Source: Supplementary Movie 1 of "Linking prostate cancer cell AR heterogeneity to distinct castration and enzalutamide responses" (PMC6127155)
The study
The authors made genetically matched clones of the human prostate cancer line LNCaP, some with AR tagged (AR+, RFP) and some with AR knocked out by CRISPR-Cas9 (AR-KO), and compared their growth and their responses to androgen, castration and the anti-androgen drug enzalutamide.

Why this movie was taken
It is part of single-cell tracking by time-lapse microscopy. It follows a cell of AR-KO clone KO-16 in medium with 2 µM enzalutamide. Green is GFP, used only to label the AR-KO cells; it is not a reporter of AR or drug activity. It is a single panel, apparently phase contrast with GFP overlaid, taken with a 20x objective on a JuLI Stage incubator microscope. Images are 2 h apart; the printed clock runs from 0 to 142 h (72 images; the counter's 214 h is not reached). The video file repeats images. Printed scale bar 125 µm.

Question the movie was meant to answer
What does a single AR-KO cell do over several days in enzalutamide: does it divide, stay undivided or die, and when?

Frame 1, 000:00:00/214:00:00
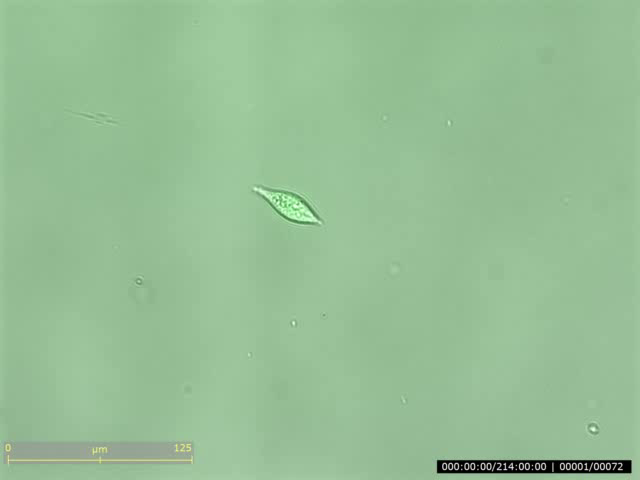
The system is one LNCaP prostate cancer cell that has lost its androgen receptor. In parental LNCaP cells, androgen binds AR, which moves to the nucleus and switches on genes that support secretory identity, metabolism and entry into S phase. Enzalutamide competes for the ligand pocket and hinders AR's nuclear entry and DNA binding, so AR-dependent cells usually slow or arrest. This KO-16 cell lacks that target, so any proliferation must run on AR-independent signals, probably growth-factor pathways such as PI3K–AKT, which is overactive in PTEN-deficient LNCaP. The movie therefore asks whether a cell without AR can keep cycling in 2 µM drug, or instead rests or dies; a single cell cannot by itself separate the knockout's effect from clonal variation.

At clock zero the cell is alive by appearance, attached and in interphase. It is stretched into a spindle about 50 µm long, with a tapered adhesive process at each end, whereas a mitotic cell would round up. Its smooth, unblebbed edge and retained GFP suggest an intact membrane, and its granular cytoplasm probably reflects organelles and vesicles. No neighbouring cell is visible, so it lacks contacts here and later daughters should be traceable. Its cell-cycle stage within interphase cannot be told.

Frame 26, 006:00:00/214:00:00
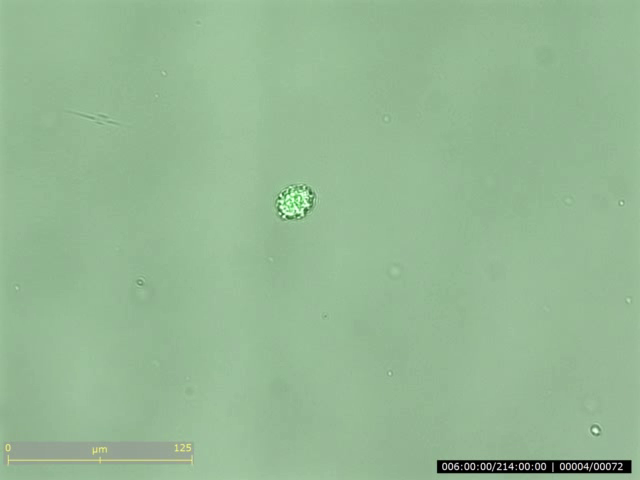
The cell has given up its spindle shape and rounded, probably to enter mitosis. It stays stretched at 2 h, but by 4 h it has withdrawn both processes and become a smooth, refractile sphere about 23 µm across. In mitosis generally, CDK1 drives disassembly of focal adhesions while RhoA-driven actomyosin stiffens the cortex and osmotic pressure swells the cell, making room for the bipolar mitotic spindle. If so, the cell has reached M phase without AR and in enzalutamide. Chromosomes are not labelled, however, and detachment or early death also rounds cells.

By 6 h the surface has become knobbly and the cytoplasm coarsely granular, so the cortex is probably blebbing. Blebs can vent pressure around anaphase and cytokinesis, but apoptosis, including death during mitosis, also produces them. The retained GFP and lack of shrinkage argue against lysis or advanced apoptotic condensation, yet no furrow or pair of daughters is visible. Division is therefore not shown: two respreading daughters would support it, fragmentation would mean death.

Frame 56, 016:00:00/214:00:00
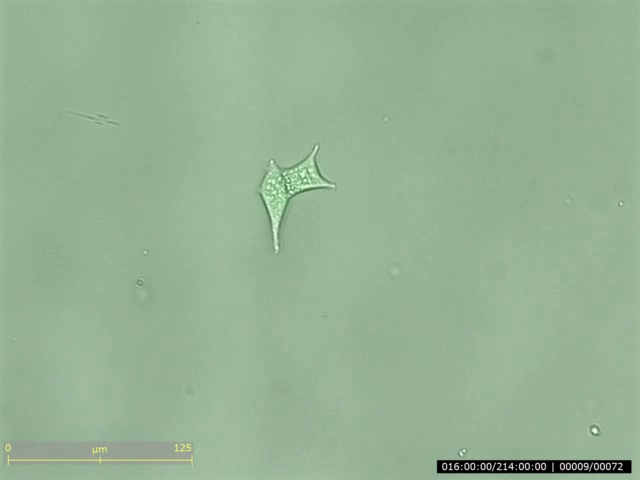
The cell has probably divided, and its two daughters have respread side by side, so an AR-independent cycle appears to have run through M phase in the drug. By 8 h the sphere has become a flattened, two-lobed body gripping the substrate by several pointed corners, which rules out the death reading of the blebbing at 6 h. Rounding lasted between 2 and 6 h. In mitotic exit generally, falling CDK1 activity lets integrin adhesions rebuild and Rac-driven actin spread the cell again; GFP looks dimmer partly because the cells are thinner.

From 12 to 16 h a granular seam sharpens across the waist, probably the daughters' contact, perhaps held by E-cadherin or a persisting midbody bridge. One daughter extends a tapering process while the other keeps two short corners, suggesting independent polarity. The furrow itself was missed and nuclei are unlabelled, so a binucleate cell after failed cytokinesis remains possible; separation would settle it.

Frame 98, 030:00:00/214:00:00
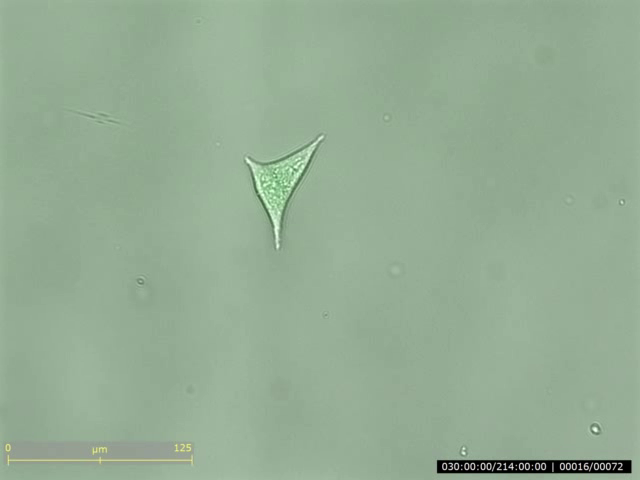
The system now looks like one polarised body, but it is probably still two daughters packed into a shared outline. Between 18 and 20 h the sharp seam of 16 h breaks up and the two lobes swing together into a triangle anchored by three processes. A fainter granular midline remains, clearest at 28 h, when it runs from the concave edge toward the opposite tip, and a small nub marks that edge at 22–24 h. That would fit sister cells overlapping or held by cadherin contacts, perhaps with a midbody bridge not yet cut. The spread area, about twice the founder's, is compatible with two cells. Failed cytokinesis leaving a binucleate cell remains possible, since neither nuclei nor membranes are marked.

From 22 to 30 h the triangle holds, with actomyosin tension probably drawing its edges inward between adhesive tips, while one process lengthens slightly. Retained GFP and a smooth edge indicate survival in enzalutamide, and no second rounding appears. In other cells, tetraploidy can trigger a p53-dependent G1 arrest, and p53 is wild-type in LNCaP; later separation or another mitosis would test whether this body is one cell or two.

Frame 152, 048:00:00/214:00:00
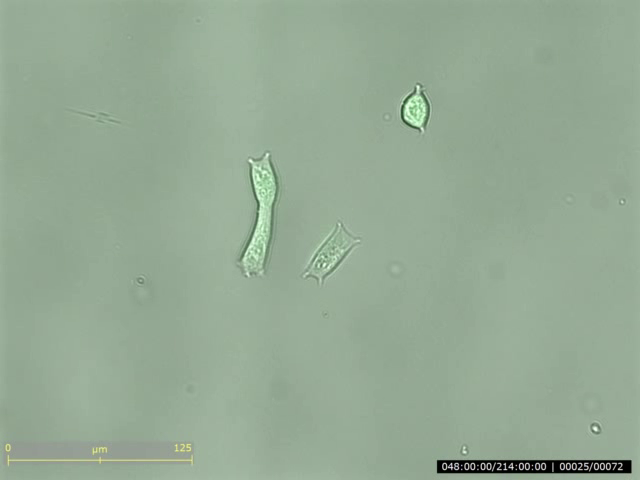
The lineage is proliferating in enzalutamide: both first-division daughters enter a second mitosis together. At 32 h the triangle has resolved into two touching spheres, each about 23 µm across like the original rounded cell, and one holds a bar resembling a metaphase plate. At 34 h the pair has become a three-lobed body, with one lobe small and pinched off by a furrow, so at least one sphere has probably just cleaved while its sister lags slightly. Two full-sized mitotic cells make two overlapped daughters the better reading of the triangle.

The progeny flatten into a compact cluster by 36–38 h. By 40–44 h four nucleus-like bodies can be told apart, and at 46 h four spread cells are visible, one very thin and flat. At 48 h they lie as three bodies, the longest waisted and probably two cells end to end. Separation probably reflects Rac-driven protrusion pulling against weak cadherin contacts. About 28 h between roundings implies a working AR-independent cycle, with no sign of death. The compact outlying cell keeps its GFP and tapered processes, so it is more likely poorly spread than dying.

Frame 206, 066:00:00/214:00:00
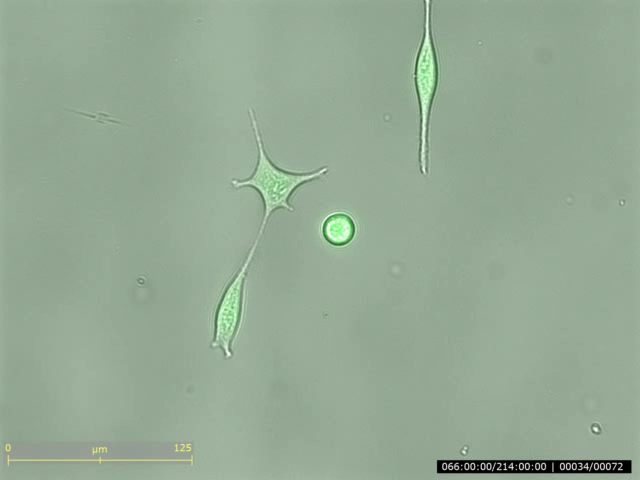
The lineage now holds four living cells in enzalutamide, and they are diverging. The waisted body draws out to a thin, beaded strand at 56 h, confirming two cells end to end, but at 58 h the sisters are broadly joined again before parting a second time. By 66 h one is star-shaped and the other drawn out, linked by a lengthening strand. Either the sisters respread over each other and the strand is a trailing process still stuck to the neighbour, or cytoplasm flowed back along a persisting intercellular bridge. The compact outlying cell respreads by 50 h, then becomes a thin spindle with long processes, supporting the earlier view that it was not dying. In LNCaP, androgen deprivation can induce a neuroendocrine-like shape (PMC6911083), but shape alone cannot show that here.

The fourth cell stretches to about 80 µm at 52 h and is a smooth sphere about 22 µm across by 54 h, only about 22 h after the previous rounding. It is as wide as the mitotic spheres at 32 h but shows no clear plate, and it is still round at 66 h, far longer than the first rounding of under 6 h. Its retained GFP and unblebbed edge indicate survival so far. A spindle-checkpoint delay is plausible, as is loss of adhesion or early death; respreading as daughters or fragmentation would decide.

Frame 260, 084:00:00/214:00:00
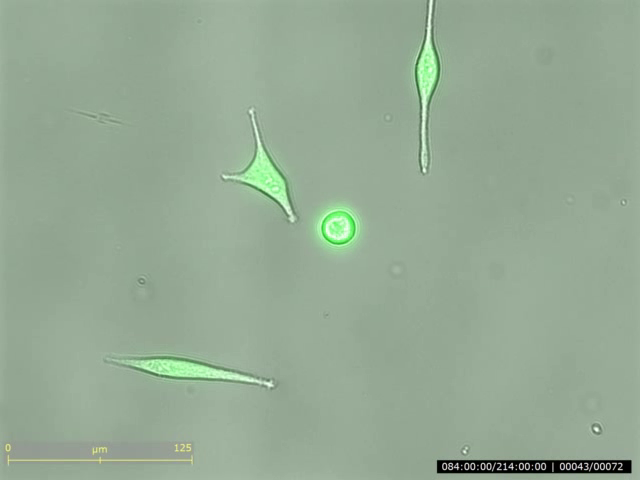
The four cells stay alive, but none divides, so proliferation in enzalutamide has slowed or paused. The three spread cells have gone about 50 h since the last paired rounding without rounding again, nearly twice the earlier interval. They may be in a long G1 or quiescent, perhaps through isolation, drug stress or clonal variation; cycle stage is unmarked.

The strand between two sisters is gone by 68 h. The outer sister shortens to about 48 µm, as if tension had been released, then turns, respreads and lengthens to about 115 µm by 84 h. This fits either a detached trailing process or a late-broken bridge. Its former neighbour withdraws one arm by 78 h and extends another, so its adhesions are still remodelling.

The round cell has now stayed spherical for about 30 h. Its bright GFP and smooth edge argue against lysis, but so long without a furrow makes ordinary mitosis unlikely; mitotic arrest, slippage without respreading, or lost adhesion fits better. GFP brightens in every cell, probably partly accumulation, though display gain could contribute.

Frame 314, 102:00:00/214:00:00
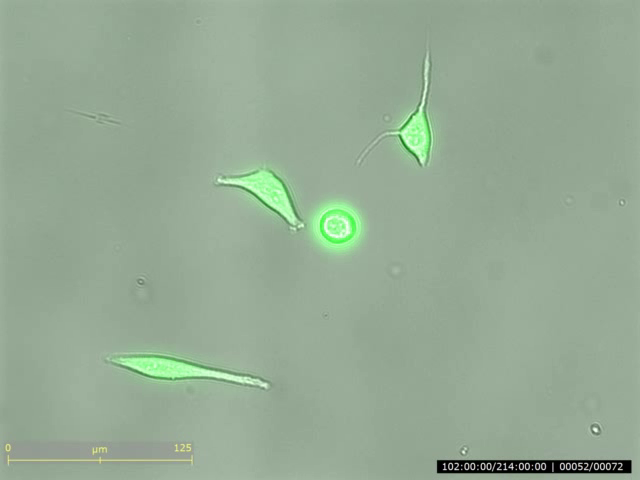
The four cells remain alive and migratory in enzalutamide but still do not divide: the three spread cells have gone about 70 h since their paired rounding at 32 h, strengthening the case for a long G1 or quiescence. Adhesion turnover continues, so cycling and motility are uncoupled here.

The thin spindle-shaped cell moves its body about 45 µm along its own axis, mostly by 90 h, taking up much of the leading process while the rear one trails and thins. A fine side branch appears by 90 h, lengthens by 92 h and persists. Actomyosin contraction probably pulls the body toward forward adhesions, as in neuronal saltatory migration; this resemblance is not evidence of neuroendocrine change. The three-armed cell thins one arm at 92 h and withdraws it by 96 h, becoming bipolar. The lower spindle barely moves.

The round cell has stayed spherical for about 48 h. Retained, brighter GFP argues against membrane rupture, making lost adhesion or a post-slippage state likelier than continuing mitosis.

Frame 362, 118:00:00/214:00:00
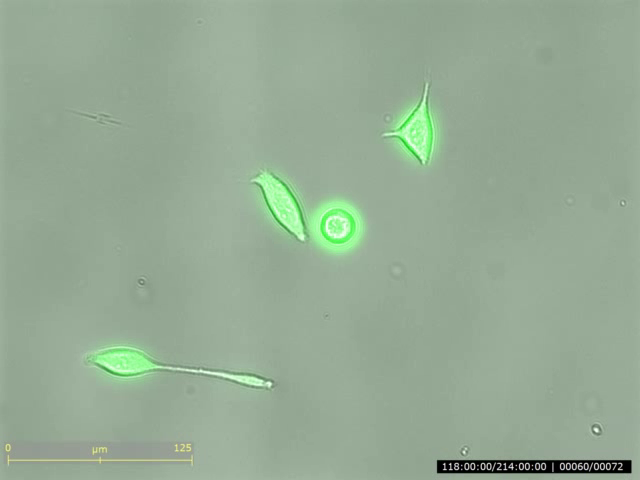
None of the four cells divides, and the three spread cells draw in cytoplasm and processes, mostly between 106 and 110 h. The upper cell withdraws most of its side branch, from roughly 35 to 10 µm, and shortens its long process as its body broadens. The side branch I called persistent was therefore temporary, which favours adhesion remodelling over stable neurite-like differentiation. The middle cell thins one arm by 110 h and absorbs it by 118 h. The lower spindle gathers its cytoplasm into a compact body that shifts about 25 µm away from a still-anchored tail, leaving a thin tether with a swollen end; probably the body contracts forward faster than the rear adhesions release.

The near-simultaneous timing hints at a shared cue, such as a disturbance of the medium, but chance is possible. Retraction can precede mitotic rounding, yet none of these cells rounds, now about 86 h after the paired rounding. The spherical cell, round for about 64 h, keeps its GFP and smooth edge, showing neither respreading nor lysis.

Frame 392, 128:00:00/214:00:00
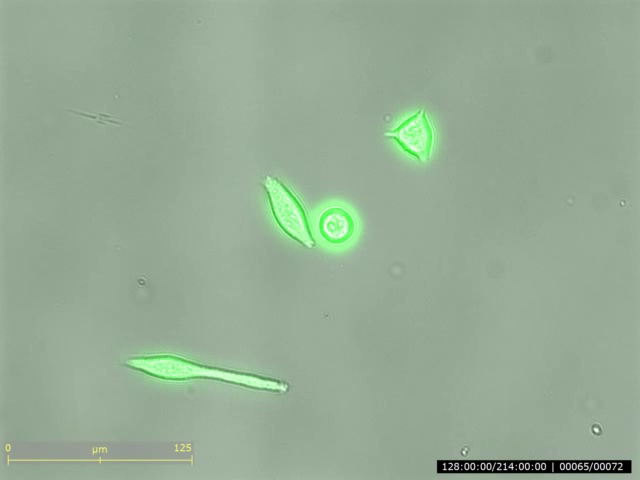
The lower spindle-shaped cell reverses direction, so the swollen end I read as an unreleased tail at 118 h is now acting as its front. That end thickens from 120 h and advances about 10 µm. The thin tether fills with cytoplasm, and the body follows by about 30 µm, mostly after 124 h, as the opposite tip lets go. Probably Rac-driven protrusion and new adhesions won at this pole, while RhoA-driven contraction at the other pushed cytoplasm through.

The upper cell, by contrast, keeps retracting: it absorbs most of its long process between 124 and 126 h, becoming a compact, angular body under 40 µm long. This could precede mitotic rounding, but it still holds its adhesive corners, so weakened adhesion is equally plausible. The middle cell barely shifts.

No cell divides or lyses. The spread cells are now about 96 h past the paired rounding, so motility continues without visible cycling in enzalutamide. The spherical cell, round for about 74 h, keeps its GFP and smooth edge.

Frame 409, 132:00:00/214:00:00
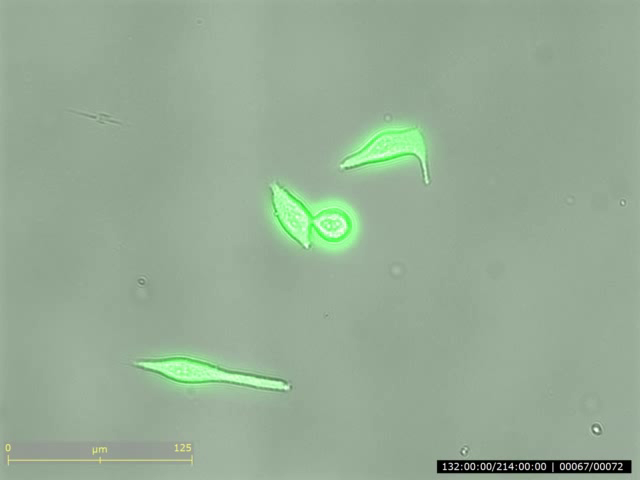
The spherical cell makes its first clear shape change after about 76 h round: between 130 and 132 h it becomes a teardrop whose point meets the flank of the middle cell. The neighbour's edge is drawn into a matching peak, so the junction probably carries tension, perhaps through E-cadherin linked to actomyosin. The round cell may be rebuilding adhesion, or its neighbour may be pulling on a passive partner. Its strong GFP and intact outline favour a living cell with weak substrate adhesion over lysis, and make continuing mitosis still less likely; there is no sign of a cleavage furrow.

The upper cell respreads by 130 h, so its earlier compaction was not mitotic entry. It advances a process about 38 µm toward the pair, probably by Rac-driven protrusion, while its ragged opposite side resolves by 132 h into a thin arm. The lower cell's body continues about 10 µm in its reversed direction. No cell divides or dies, about 100 h after the paired rounding.

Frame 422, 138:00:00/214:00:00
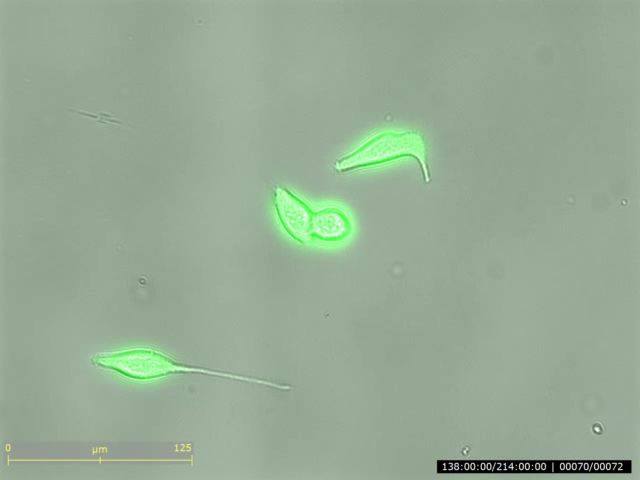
The once-spherical cell is now adhering actively to the middle cell: its pointed contact has widened by 134 h into a broad, straight junction that persists at 138 h. Cadherin engagement with local actin remodelling could spread contact this way, supporting the rebuilding-adhesion reading at 132 h over a passive pull. A boundary remains between them, so they have not fused. By 138 h the cell is oval with a slightly pointed outer end, but it stays bright-edged and barely spread on the substrate.

The lower cell switches direction again, so the reversal described at 128 h was not lasting. Its former front thins and appears to shorten by 136 h, then the body shifts about 27 µm the other way by 138 h, trailing a fine tether to the anchor seen at 132 h. That process was probably drawn so thin that its end was missed at 136 h, though regrowth is possible.

The upper cell barely advances. No cell divides or dies, about 106 h after the paired rounding.

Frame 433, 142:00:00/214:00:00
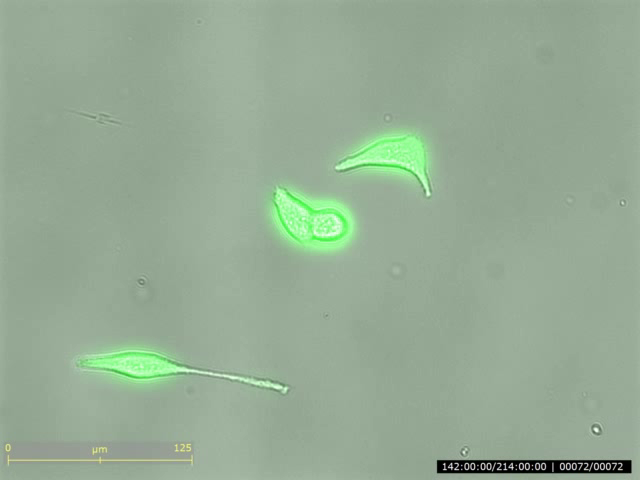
The cells end the movie alive and remodelling their adhesions. The lower cell now protrudes from both poles: its leading tip advances about 10 µm while the far half of its thin process swells with granular cytoplasm at an unmoved tip, and the body barely shifts. Competing Rac-driven fronts probably share cytoplasm and tension, which would explain its repeated reversals. The upper cell lengthens its arm away from the pair by about 10 µm and broadens at that arm's base, while its opposite tip stays anchored. In the pair, the notch shallows as the contact tightens, consistent with cadherin adhesion; the boundary persists and the former sphere still spreads little.

Overall, this AR-KO lineage probably divided twice, after rounding at about 4 h and 32 h, giving four cells. None visibly divided or died in the next 110 h. AR is thus not needed for early proliferation or survival in enzalutamide here, but one lineage without a drug-free control cannot explain the later pause.

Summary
One AR-knockout LNCaP cell founded a four-cell lineage in 2 µM enzalutamide, then stopped visibly dividing. Without AR, its cycling must rely on other signals, probably PI3K–AKT. The spindle-shaped founder rounded by 4 h and respread by 8 h as a two-lobed body, then packed into one triangular outline with a faint midline at 20–30 h. At 32 h two touching spheres, each as large as the founder's and one with a metaphase-like bar, entered mitosis together; a furrowed, three-lobed body followed at 34 h. Four nucleus-like bodies showed at 40–44 h and four spread cells at 46 h. One pair parted at 56 h, rejoined at 58 h and separated by 68 h.

From then on the cells migrated and remodelled adhesions without dividing. Three stayed spread, retracting at 106–110 h and later re-extending, while the lower one repeatedly reversed direction. The fourth was a sphere by 54 h and stayed round for about 76 h, then attached to its neighbour from 132 h. All four kept GFP and intact outlines to 142 h. GFP brightened, perhaps by accumulation, perhaps by display gain.

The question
The AR-KO cell divided, and its daughters divided again: roundings at about 4 h and 32 h led to four cells by 46 h. No cell visibly died, and none divided again up to 142 h.

The movie answers well for early proliferation and survival. The first cytokinesis is inferred from the later two full-sized spheres, because 2 h sampling missed it; the second is caught in part at 34 h. In the study's companion movies, a KO-03 cell also reached four cells in enzalutamide, by 54 h, and none of the four rounded again by 138 h, so the later pause is not unique to this lineage. A single AR+ cell (AR-30) in the drug rounded from 4 to 18 h and blebbed at 22 h, yet respread undivided and was still one cell at 140 h; rounding alone is therefore not division. These few cells fit AR-independent cycling, but without drug-free controls and more lineages they cannot show what causes the pause or how general the difference is.

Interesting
First, the daughters shared one outline with only a faint midline at 20–30 h, then rounded together at 32 h. Tight overlap of two sisters is likeliest; delayed abscission could also have kept their cytoplasm shared and their cycles synchronised. The KO-03 sisters, which lay apart, rounded about 4 h from each other. Confidence in the mechanism is low. H2B and membrane markers imaged every few minutes, with photobleaching across the pair, would test it.

Second, one cell stayed round for about 76 h without lysing, then widened a junction with its neighbour while barely spreading on the substrate. It may lack substrate adhesion yet retain cadherin adhesion, perhaps after mitotic slippage. By contrast, a long-rounded labelled cell in the KO-03 movie lost most of its signal and turned granular by 130 h, which is what death looks like here. The behaviour is clear, the mechanism is a guess. A FUCCI reporter, DNA content, E-cadherin and paxillin imaging, and cadherin blocking would help.

Third, all four cells paused after dividing only twice, while the spread ones stayed motile, and the KO-03 lineage paused similarly. This could be quiescence caused by isolation, medium exhaustion, drug or repeated imaging. Confidence in the pause is high, in its cause low. CDK2-activity and p21 reporters, with and without drug, at several densities and across clones, would separate these.

